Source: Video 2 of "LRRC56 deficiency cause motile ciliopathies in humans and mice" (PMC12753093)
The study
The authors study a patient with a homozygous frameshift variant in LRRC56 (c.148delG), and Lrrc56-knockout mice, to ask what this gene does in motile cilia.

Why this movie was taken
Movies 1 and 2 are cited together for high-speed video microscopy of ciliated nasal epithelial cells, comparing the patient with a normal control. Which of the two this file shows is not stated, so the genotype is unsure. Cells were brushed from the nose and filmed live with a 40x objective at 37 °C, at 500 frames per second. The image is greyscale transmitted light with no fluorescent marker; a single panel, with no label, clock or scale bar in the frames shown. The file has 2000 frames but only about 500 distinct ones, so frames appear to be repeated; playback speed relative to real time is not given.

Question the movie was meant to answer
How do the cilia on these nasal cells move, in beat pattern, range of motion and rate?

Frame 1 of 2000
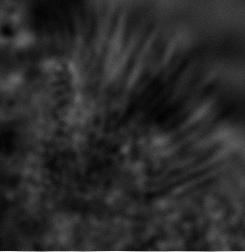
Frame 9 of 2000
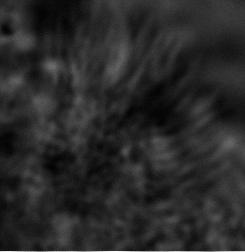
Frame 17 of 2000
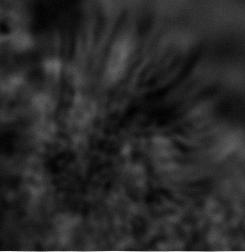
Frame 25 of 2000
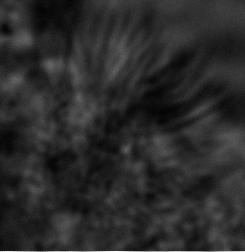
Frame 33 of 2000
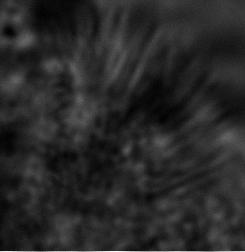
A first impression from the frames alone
A ladder-like row of spots beside the tuft comes and goes with the rounded neighbour's rhythm, not the tuft's. Frames: a column of small, regularly spaced dark marks beside a bright spot is clearest in frames 1, 400, 685, 742, 1312, 1377, 1654 and 1997. In frames such as 286, 514, 571, 1198, 1255, 1483 and 1825 it is weak or absent and the bright spot is a single rounded blob. Folded on the neighbour's 31.3-frame period, the ladder frames fall within about the last third of the cycle and the start of the next, and the blob frames fall at about 0.1 to 0.45. Folded on the tuft's 33.4-frame period, the ladder frames scatter. Frames 25 and 343 are ambiguous. Inference: this may be a row of ciliary bases or obliquely viewed cilia of a second ciliated cell, or a surface with regular structure carried in and out of focus by that cell's beat. It would place the independent oscillator directly against this tuft, which makes the lack of frequency locking more striking.

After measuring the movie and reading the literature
Second ciliated area beside tuft keeps own beat
A small ladder of stripes beside a tuft of beating nasal cilia appears once per beat of the area next to it, which runs about 7% faster than the tuft and gains about four beats on it during the clip; this is an ordinary kind of difference between patches of cilia, and what the stripes are is not settled.

What cannot be decided comes first. The clip has one focal plane and no cell marker, scale or genotype. The identity of the stripes, and whether the area they belong to is a separate cell, are therefore untested.

The observation holds. Beside the main tuft, three or four rungs appear for a few frames and then give way to a bright blob and slanting streaks. The whole preparation rocks with a period near 32.3 frames, and a rigid template picks up that rocking. Once motion is allowed for, three templates all give 31.34 frames, and folding on 31.3 explains 36-64% of the variance against 1-7% for the tuft's 33.4.

I then detected ladder events without any phase reference. All 62 fall within an eighth of a cycle of one phase of the motion-corrected rounded body. Against the same left domain more than 70 pixels away the count is 58 of 62, against the leftmost cilia 60 of 62, against the lower tuft cilia 20 of 62, and against rocking 29 of 62, the last two not significant. The left domain gains about four cycles on the tuft.

Several results weaken the neat version. The uncorrected rounded body agrees in only 41 of 62 events, and the upper tuft cilia keep a weak relation (R 0.27, p 0.009), most simply because both rhythms overlap there. The border is fairly sharp low in the image but gradual higher up. Rung spacing, 11 pixels, is tighter than shaft spacing of 13-15 and does not identify the rungs. Fine detail in the ladder rises when detail in the next patch falls, as a focus change would also give. I put cilia or their bases at 60%, a surface passing through focus at 27%, fringes at 11% and compression at 2%.

Video1 also has patches with different periods, near 32, 41 and 49 frames. Whether it has a ladder cannot be said: the stripe scan failed to pick out the known one.

The passages read in the paper give a mean rate of 13.3 Hz and a rigid pattern; none of the figures and supplements opened maps nasal beating. Frequency patches, with one rate per cell, are known in the zebrafish nose, and zones with separate rates are known in human nasal brushings. About 16 against 15 Hz, if a file frame is 2 ms, is ordinary. This is one pair of domains in one movie: a correct observation of a known behaviour, with no link to LRRC56 shown.

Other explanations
(1) Textured cell surface carried through focus by the neighbour's beat, no cilia attached: 27%. For: fine detail in the ladder box is highest (1.23 of mean) at the phase where the left patch is lowest (0.91), and the bright edge also rises (1.11). Against: slanting streaks replace it. Needs refocusing; cannot be run.
(2) Optical fringes of a curved edge: 11%. One focal plane cannot exclude them.
(3) Compression, block or interlace pattern: 2%. Rungs move with tissue (r -0.93) and recur at one phase in 62 of 62 events; the mod-8 test was uninformative.
(These three and the 60% above are shares for what the rungs are. The next two concern timing only.)
(4) Driven by the tuft or by whole-cluster rocking: under 3%. 20 of 62 and 29 of 62 events, neither significant; weak upper-cilia relation R 0.27, p 0.009 is most simply mixed signal, but slight coupling is not excluded.
(5) One oscillator with drifting frequency: under 2%. Per quarter 31.1-31.3 against 33.2-33.8 for the lower cilia.

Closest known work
Nearest: PMC9940908 (passages opened). Same: cilia beat in frequency patches on transmission FFT maps, cilia of one cell share a similar frequency, synchrony is local. Differs: live zebrafish nose, no ladder. PMC4518898 (opened whole). Same: human nasal brushings, stabilised high-speed video, zones with separate frequencies and 'the variety of frequencies we can observe on a single sample'. Differs: a method abstract, no slip count. PMC6467870 (passages opened): broad CBF spread within a biopsy or culture, variable coordination. PMC10394421 (passages opened): CBF mapping in airway cultures. PMC12755065 (passages opened): Lrrc56 loss in Xenopus and dynein arms; nothing on phase between cells in those passages. PMC11832119: search result only. Left as new: only this instance, a ladder-like strip that reports the phase of one domain at its border.

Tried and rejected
Rigid template without motion correction (32.32, rocking). Unregistered rounded body as reference (41 of 62; replaced by the registered one, 62 of 62). Template-free ladder-band power in four control boxes: 33.26-33.51, none at 31.3 as the leading peak, though upper cilia has 31.5 at 0.75 of its peak. Spacing as evidence for cilia (does not discriminate). White noise, background and cell-body spacing controls: 7, 23, 19 px. Mod-8 block test: uninformative. Stripe-contrast scan as a ladder detector for Video1: failed its own positive control. My earlier wording of a 'narrow' border and 'same phase in all 63 cycles' is withdrawn: the border is partly gradual, and the reference-free count is 62 of 62. Micrometre spacing not attempted: no scale.

